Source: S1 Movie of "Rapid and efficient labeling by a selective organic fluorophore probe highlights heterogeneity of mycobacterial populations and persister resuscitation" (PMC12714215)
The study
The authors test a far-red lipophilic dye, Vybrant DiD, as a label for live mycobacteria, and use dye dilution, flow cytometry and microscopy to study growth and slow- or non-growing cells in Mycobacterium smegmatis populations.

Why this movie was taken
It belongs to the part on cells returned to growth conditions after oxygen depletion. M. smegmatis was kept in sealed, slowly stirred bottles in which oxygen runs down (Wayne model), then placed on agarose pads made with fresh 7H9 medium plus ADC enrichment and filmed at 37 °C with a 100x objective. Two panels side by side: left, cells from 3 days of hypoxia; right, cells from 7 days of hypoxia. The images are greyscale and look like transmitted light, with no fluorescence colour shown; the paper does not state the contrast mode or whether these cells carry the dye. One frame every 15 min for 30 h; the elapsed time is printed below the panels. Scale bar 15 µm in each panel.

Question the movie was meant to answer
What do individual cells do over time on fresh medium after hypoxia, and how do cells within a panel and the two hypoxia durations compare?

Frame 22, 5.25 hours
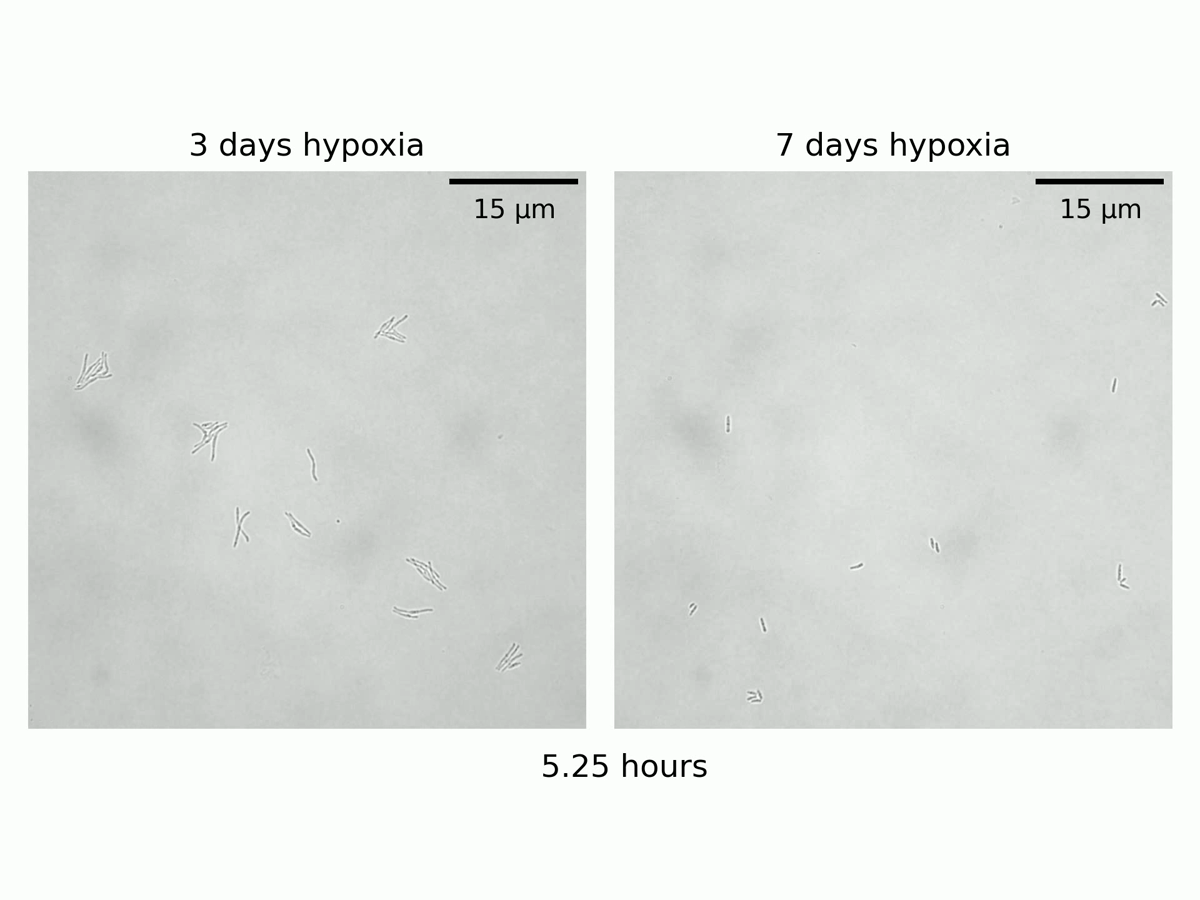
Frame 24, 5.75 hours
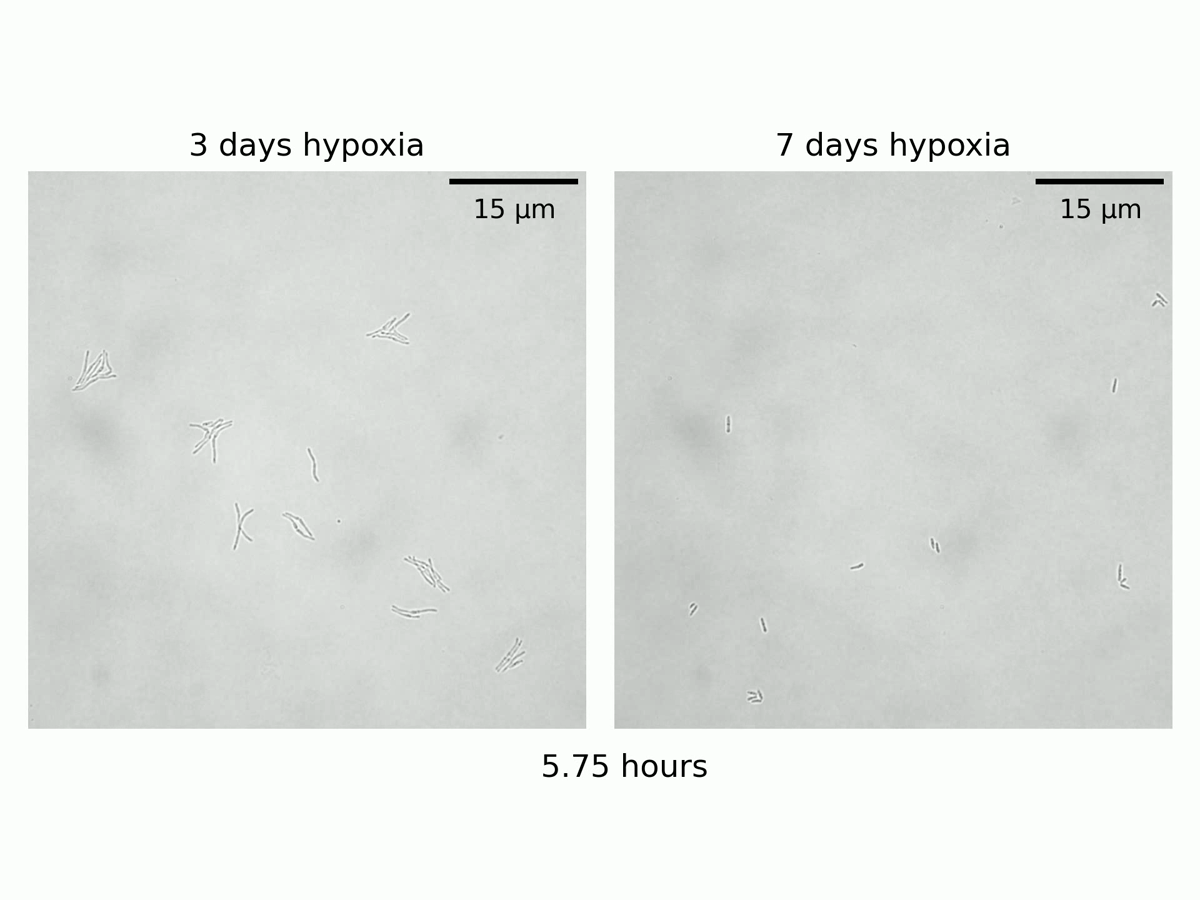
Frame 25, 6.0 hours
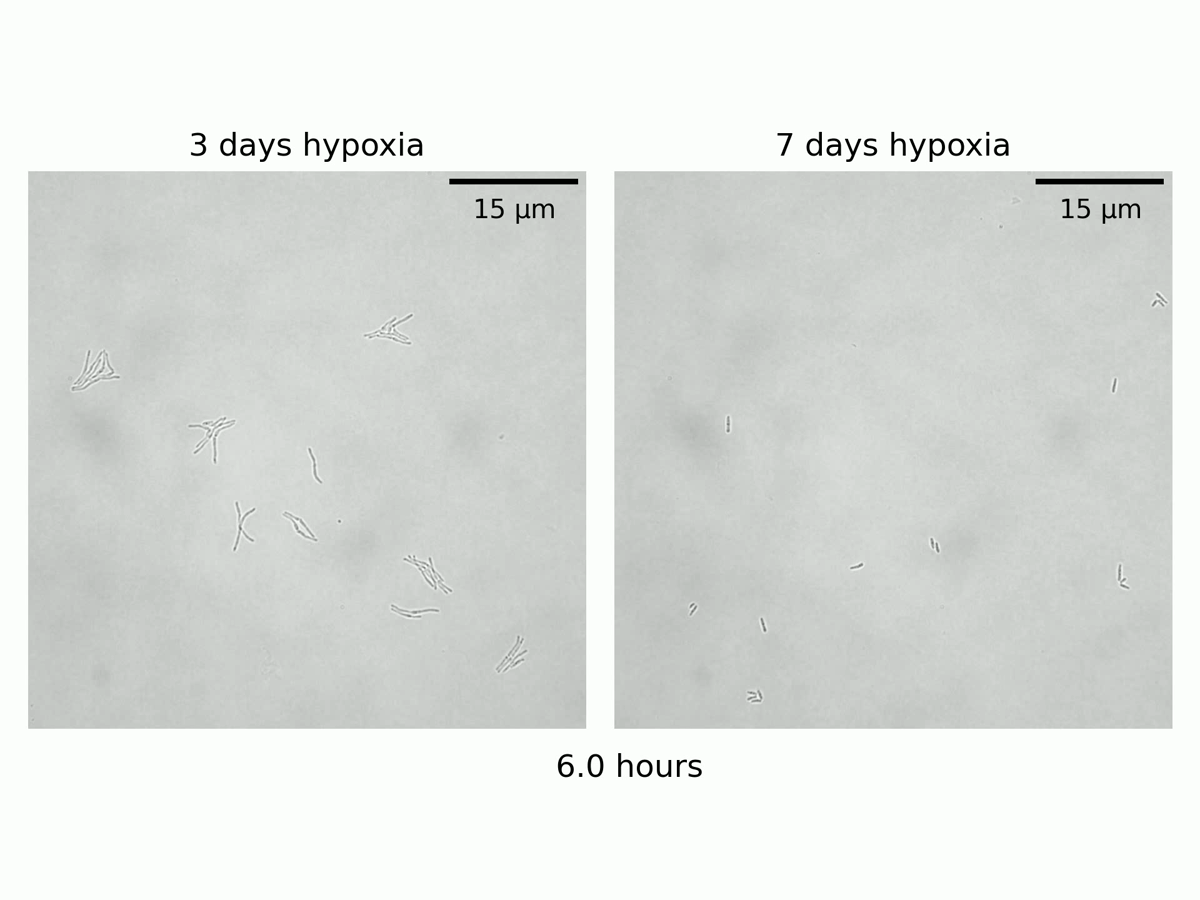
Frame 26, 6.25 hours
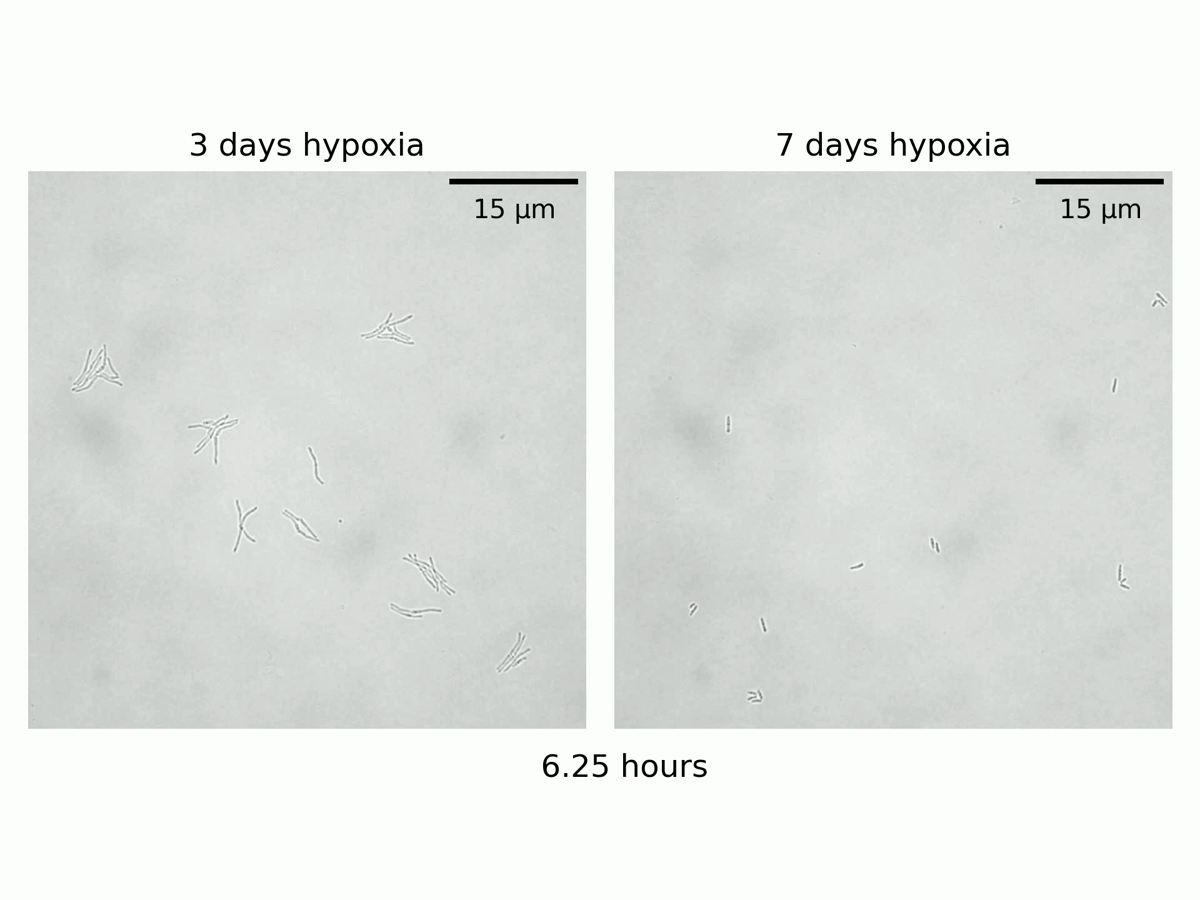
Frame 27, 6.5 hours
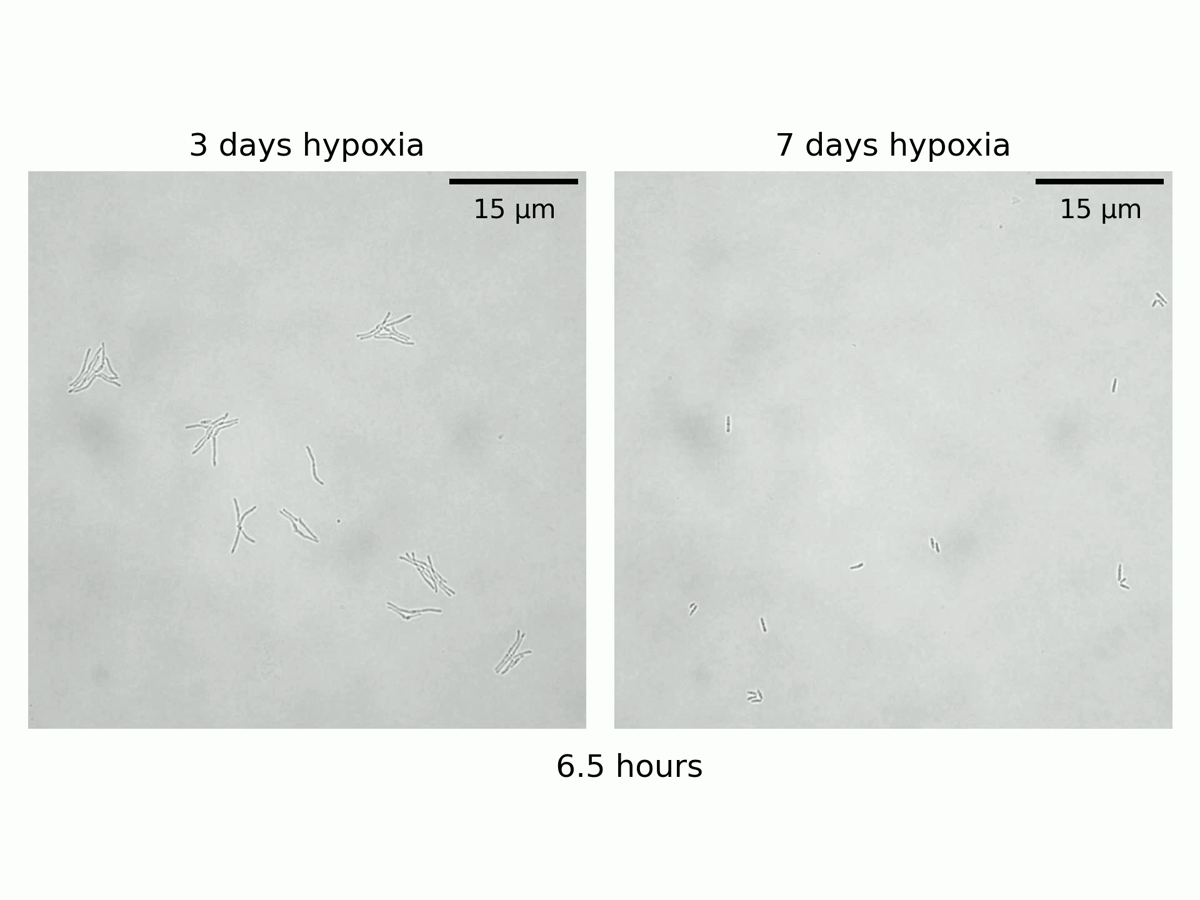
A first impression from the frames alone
Seven days of hypoxia stretches the silent phase, but the interval from first elongation to first apparent division stays about the same. Seen: 3-day groups begin elongating at about 1.75-3.75 h, and their clear lasting hinges come at about 6.5-7.25 h. Most 7-day rods begin at about 8-10 h and first bend sharply from about 13 h. The silent phase lengthens several-fold, while elongation-to-hinge stays near 3.5-5 h in both. The followed single rods reach more than twice their starting length before bending. Inference: the hypoxia-dependent delay lies mainly upstream of wall extension. Once extension starts, cells follow a fixed programme, perhaps regaining a size threshold before cytokinesis, that keeps little memory of hypoxia duration. Earlier bends in crowded 3-day groups (from about 4.75 h) could be buckling and would shorten the 3-day interval. Septa are not resolved.

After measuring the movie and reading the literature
Longer hypoxia mostly delays the start of growth
In this one movie, bacteria kept without oxygen for 7 days began to lengthen about 7.5 hours later than 3-day bacteria, while the time from lengthening to first visible split grew far less, by anything from nothing to about 1.6 hours.

After oxygen returns, M. smegmatis cells first do nothing visible, then lengthen from their poles, then split with an abrupt mid-cell bend. Which step does longer hypoxia delay?

What speaks against the finding comes first. Its claim that the interval from elongation to first division stays the same is not established. Scored by eye, the interval averages 4.8 h in nine 3-day groups and 5.7 h in six 7-day rods or groups (p=0.026). An automated snap detector, run as a check because the eye scoring was not blind, gives a 7-day interval 1.4-1.6 h longer (p=0.029-0.051), though it fires on early bends in 3-day clumps and misses the only 3-day single rod. Only the clearer 3-day subset shows no significant difference (+0.5 h, p=0.25), and failure to find a difference with so few groups is not equality.

What holds is the larger effect. All 6 timed 7-day rods or groups begin to elongate later (7.9-10.2 h) than all 9 3-day groups (0.7-2.6 h), a shift of about 7.5 h. That is roughly 80-90% of the total shift in first hinge. A rod that never grows stays flat in the same pipeline. These numbers describe cells that did grow: one rod never did, and short cells in another group were still short at 15.75 h.

One detail in the first reading is wrong. The lower-left 7-day rod's bend near 13 h is a slow kink close to a pole; the mid-cell snap is at 15.5-15.75 h by three measures.

The cause is untested. Four of 4 single rods more than double in length, adding 2.4-3.1 µm before the hinge. Steadily growing M. smegmatis adds about 3.5 µm per cycle and small-born cells take longer (PMC5506092), so ordinary size control could account for a first cycle of 4.5-6.5 h. But only one of these rods is from 3 days, clump growth before hinge is scattered (2.1-5.6 fold), and septa and DNA are not visible.

The source paper already reports longer time to first division after longer hypoxia and an uncorrelated growth rate; it does not separate elongation onset in what I could read (S1 File could not be opened). Its counted cells show peaks only about 2 h apart, so this 7-day field is unusually late. The nearest known result, in E. coli, is longer delay after longer stationary phase with similar acceleration afterwards (PMC8858994). What is left is a modest new case, in one field per duration, that the authors' raw data could settle.

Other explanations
1) Longer hypoxia also slows onset-to-division by 0.5-1.6 h. FOR: eye p=0.026 and automated p=0.029-0.051 on full sets; fitted median rate 0.186 vs 0.242 per h (p=0.16); 2 of 3 7-day single rods (5.8, 6.5 h) exceed the 3-day single (4.4 h). AGAINST: p=0.25 in clearer groups; clump bends shorten 3-day times; clump unpacking can inflate 3-day rates; single-rod rates overlap (3 days 0.165-0.19; 7 days 0.15-0.21 per h across). 50%.
2) Crowding: 3-day founders sit in larger clumps, so early bends are buckling and shorten that interval. FOR: bends at 5.0-5.5 h in touching cells. AGAINST: it cannot create the onset shift. 60% for part of the 3-day spread.
3) Some founders are two-cell chains with septa already present. FOR: the 3-day single starts at 2.6 µm and S-shaped; septated starved cells are described (PMC5005932, abstract). AGAINST: 7-day singles are about 1.6 µm. 25%, untested.
4) This 7-day field is a late tail, exaggerating the shift. FOR: Fig 6F first-division peaks are about 2 h apart by eye, while hinges here are 12.75-16.5 h. 85% for size of the shift; direction agrees.
5) Pad or temperature difference between panels. FOR: separate cultures, one field each. AGAINST: over 2 h onset spread within the 7-day panel, normal later growth. 10%, cannot be excluded.

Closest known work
Nearest: PMC8858994 (opened): E. coli from longer stationary phase show longer single-cell delays, and delayed cells have similar acceleration once growth begins. Same separation of delay from later growth; differs in organism and stress, and the passages read do not time onset to first division.
PMC12714215 (source, opened): longer time to first division after longer hypoxia, growth rate uncorrelated; lag and outgrowth not split.
PMC5506092 (opened): M. smegmatis adds about 3.5 µm per cycle, small-born cells take longer; not after dormancy.
PMC6217170 (opened): first division of starved E. coli set by FtsZ accumulation, cells lengthen before dividing; glucose pulses.
PMC13155453 (opened): M. smegmatis recovery time rises with serine hydroxamate exposure but not PBS starvation time; OD-based.
PMC5005354 (opened): M. tuberculosis reaeration lag with metabolic recovery before replication; bulk, one duration.
PMC11773413 (opened): E. coli variable time to first division, normal regrowth rate.
PMC11596219 (opened): hypoxic M. smegmatis rods average 3.4-3.5 µm, longer than the founders here.
PMC6978421 (opened): pole growth start and division are independent events.
PMC5005932, PMC5081680: abstracts only.
LEFT AS NEW: only the split of post-hypoxia delay into before and after elongation onset in M. smegmatis, in one field per duration.

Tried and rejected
Whole-panel phase correlation failed once colonies filled the 3-day field. Fixed boxes lost 7-day cells through drift after about 13 h and were replaced by moving boxes. Single-cell tracking failed for the pair and centre-right groups. The 3-day overlapping group has a threshold-dependent onset (-0.07 to 0.94 h). The centre-right 7-day group's fitted rate (0.11-0.12 per h) was left out because it mixes growing and non-growing cells. Fan: onset 8.2-9.7 h by threshold, ambiguous hinge; left out of the eye-scored main test, added in a check and included in a check. Upper-right 7-day edge group not timed for interval (rearranges, cells enter). Automated snap score as a blind check: no snap called in the non-growing rod, works on clear snaps, unreliable in clumps. Onset against interval within 7 days: rho 0.37, p=0.47, n=6. Silent-phase creep: 0.0004-0.014 per h against 0.004 in the non-growing rod; only one rod (0.0136 +- 0.0053) hints at excess.

